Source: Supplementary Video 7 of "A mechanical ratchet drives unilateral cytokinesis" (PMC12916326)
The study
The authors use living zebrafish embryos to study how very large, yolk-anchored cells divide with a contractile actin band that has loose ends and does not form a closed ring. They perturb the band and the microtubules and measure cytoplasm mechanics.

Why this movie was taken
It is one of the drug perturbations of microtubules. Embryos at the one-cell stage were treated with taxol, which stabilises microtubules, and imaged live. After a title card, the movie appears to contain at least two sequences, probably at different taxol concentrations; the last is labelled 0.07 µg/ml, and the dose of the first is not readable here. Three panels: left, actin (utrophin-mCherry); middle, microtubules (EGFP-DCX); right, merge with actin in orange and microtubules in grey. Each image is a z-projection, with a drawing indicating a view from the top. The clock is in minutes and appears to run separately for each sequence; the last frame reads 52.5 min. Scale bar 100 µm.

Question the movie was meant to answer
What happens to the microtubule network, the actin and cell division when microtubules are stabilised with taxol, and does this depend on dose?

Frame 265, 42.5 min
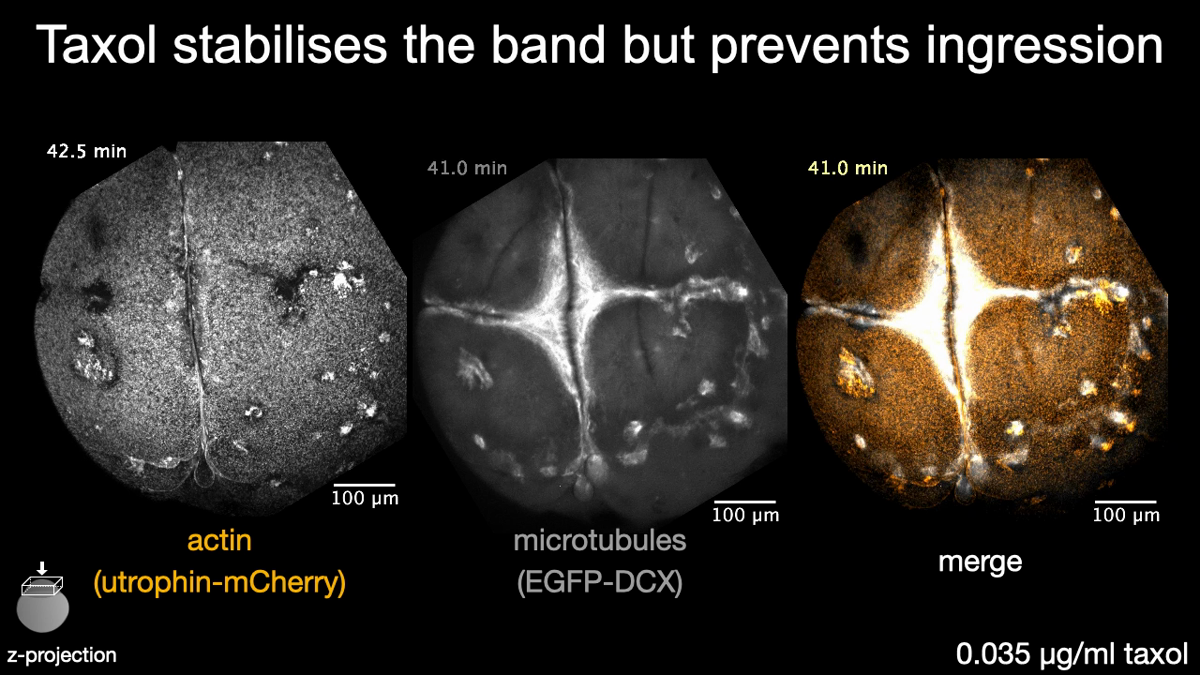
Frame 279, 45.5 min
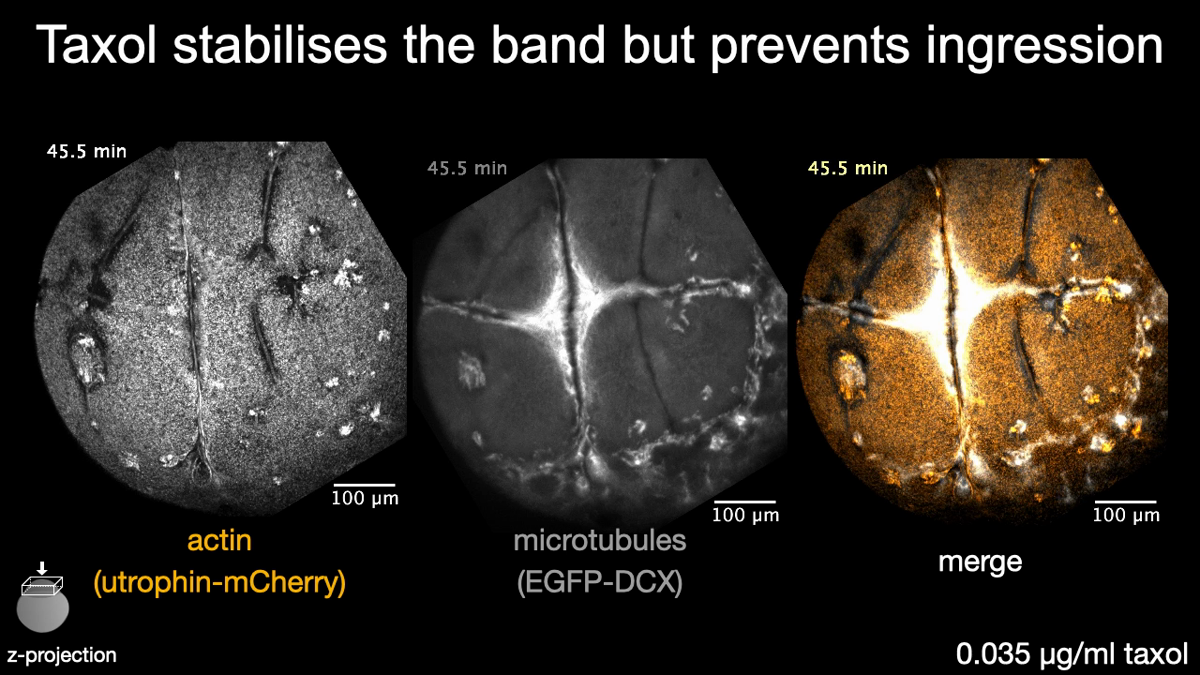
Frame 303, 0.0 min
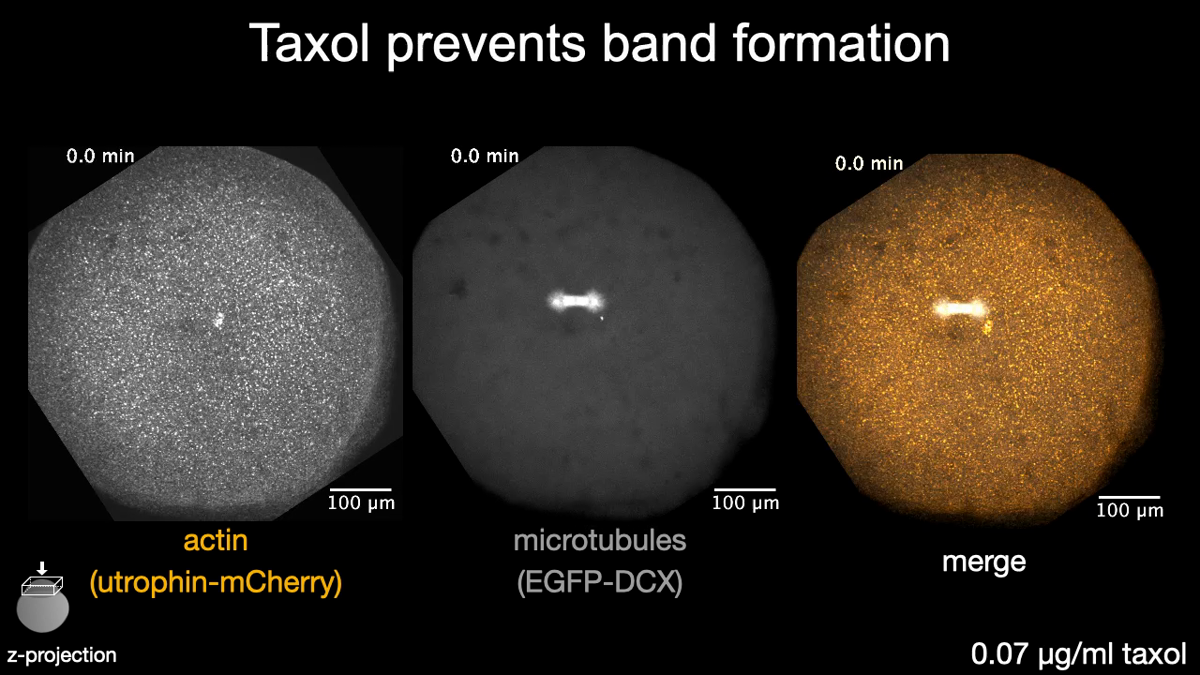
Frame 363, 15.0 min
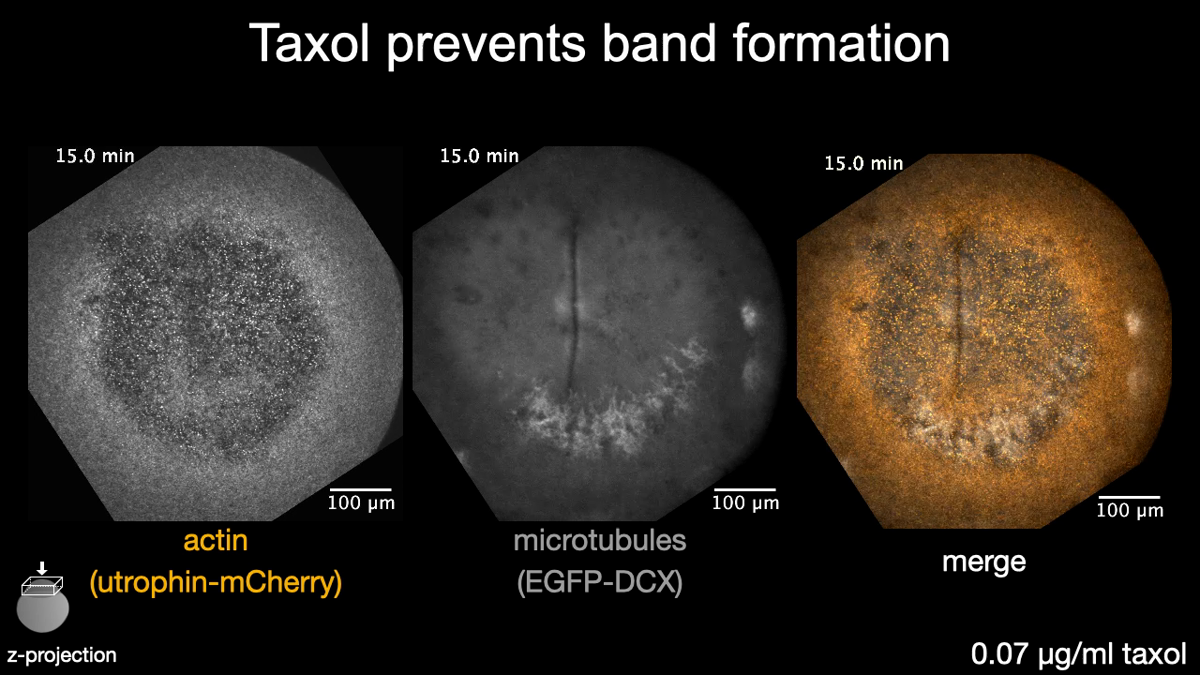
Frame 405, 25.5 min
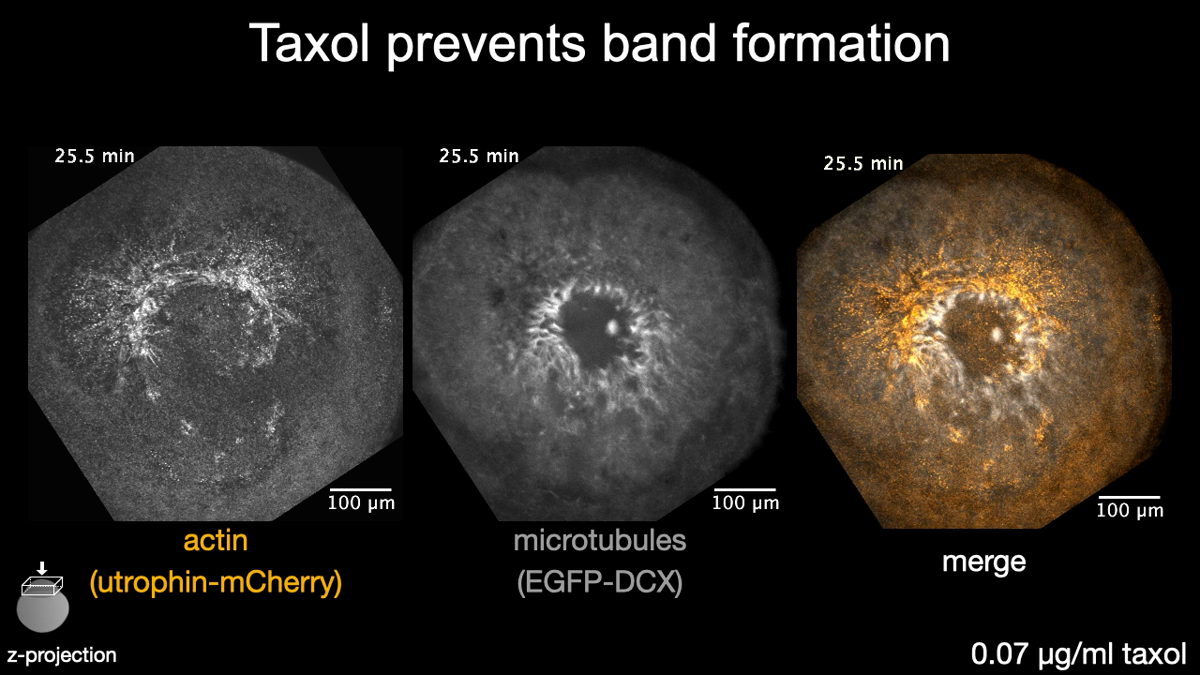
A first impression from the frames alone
At high dose, cortical actin clearing still happens but spreads over the aster footprint as a disc of puncta instead of staying along the midplane. Seen: at the lower dose actin clears in a narrow strip at the aster boundary and a band forms inside it. At the higher dose the boundary is sharp by 7.5 min, yet actin dims in patches that become a broad disc by 13.5 to 15 min, several minutes behind the aster front, leaving discrete puncta and a brighter rim by 18 min. No line forms on the boundary. Inference: the remodelling activity may be present but no longer confined to the midplane, which differs from simply losing the signal. The mottled edge and surviving puncta argue against pure doming out of the imaged depth.

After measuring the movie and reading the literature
Taxol spreads actin thinning across the aster region
In the single zebrafish egg shown at the higher taxol dose, the even actin signal at the cell surface thinned into bright dots over a patch about 340 µm wide above the microtubule asters, instead of only along the division plane; the cause is untested.

In a normal first division, actin under the membrane is removed in a narrow strip where the two asters meet, and the contractile band grows inside it (S1; text). The question is whether, at the higher taxol dose, this clearing still happens but spreads. The tests that would decide it, the z-stack, more embryos and a reporter for Aurora B or Rho, are not available, so the cause stays open.

What is seen, in 1 of 1 high-dose embryo, is a real change in the projection. Nothing is below 80% of baseline until 7.5 min; then a thinned area reaches about 340 µm equivalent diameter by 13.5-15 min. Raw signal inside falls by about 20% while the surrounding annulus rises by about 15%, so the normalised value of 0.71 overstates the loss. The area becomes grainier, although it was already somewhat grainier before onset, and dots persist clearly only at 10.5-12 min. An aster boundary is visible throughout, without an actin line.

The geometry differs from the first description. Thinning begins as a patch about 40 µm from the projected microtubule midline and as a ring near the aster rim; these then merge. It does not follow the brightest taxol microtubules. The lower dose is not purely midplane either: by eye, a mottled arc appears at the aster rim, though my ROI did not isolate it. The two doses, one embryo each, may differ less sharply than was claimed.

Three ordinary causes were considered. Leaving the imaged volume is unlikely: the low-dose movie shows that as a smooth disc with lost texture. The known M-phase dimming comes later in S5, with microtubule loss, and this embryo has a separate global dimming from about 18 min. That is not decisive, because taxol can hold microtubules through a cycle change, and S4, without taxol, has a smaller patch at a similar time. Coarse z-sampling also remains: the authors attribute rings to it, and centre-plus-ring is its expected shape. Retained texture argues against it but does not exclude it.

The paper prints this disc in Supplementary Fig. 3b and says only that the band does not form properly. Aurora B-dependent midplane actin clearing is described in frog and medaka. What is left as new is a description of wider thinning in one embryo. "The same activity, no longer confined" is an untested hypothesis.

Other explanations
(a) Coarse z-slices on a curved cortex, about 25%. The authors attribute large rings in a comparable projection to this. For: centre plus ring, nearly fixed ring radius, and z-step not given in the Methods passages I read. Against: definite onset, ragged edge, texture kept or increased. Not excluded.
(b) Cortex wholly leaving the imaged volume, about 5%. The low-dose disc is a positive control: smooth, texture 13.1 to 4.5; the high-dose disc is the opposite.
(c) Early or altered M-phase actin wave, which the paper describes, about 25%. For: it begins near the centre, and in S4 a mottled patch appears about 9 min after the -8 min anaphase figure. Against: in S5 dimming comes at 17-20 min with microtubule loss (actin 132 to 88, microtubules 87 to 68) and texture falls (13.8 to 12.2), whereas this starts at 7.5 min and is followed by another dimming from about 18 min. Taxol may keep microtubules through a cycle change, so persistence of microtubules is not independent proof of interphase.
(d) Damage, phototoxicity or wound-like aggregation near the polar body: not tested; no matched vehicle-treated embryo.
Causes may combine, so figures need not sum to one.

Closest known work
Nearest opened: PMC13640693 (2026 preprint, keyword passages). Same: F-actin is cleared at the midplane between asters in frog extract and embryos and medaka, and partial or timed Aurora B inhibition prevents it. Differs: bulk midplane actin, no taxol passage returned, no cortical disc. PMC12916326 (source, opened): shows this embryo without describing the disc. PMC2686166 (opened by keyword): zebrafish Aurora B mutants have a shortened central furrow; no disc in the passages returned. Abstract only: PMC11099102, Dictyostelium aster areas are round Formin B areas depleted of myosin II and cortexillin; PMC7401816, dynein removes polar cortical myosin II in C. elegans. Left as new: only the description and timing of footprint-wide thinning in one high-dose taxol zebrafish embryo.

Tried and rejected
Uniform display rescaling: rejected, inside falls while outside rises. Repeated frames: 6-frame holds accounted for. Noise alone: no pixel in the measured area below 0.8 before 7.5 min. Clearing tracking the brightest taxol microtubules: rejected. Plain dropout: disfavoured by the low-dose positive control. Low-dose arc ROI: no clean dip; the other ROIs also fell (mid-right 163 to 129, left 145 to 118, frames 99-117), so I do not claim a measured arc. Cycloheximide S6: no comparable disc over about 49 min, but it is a side view and a single embryo, so weak evidence.

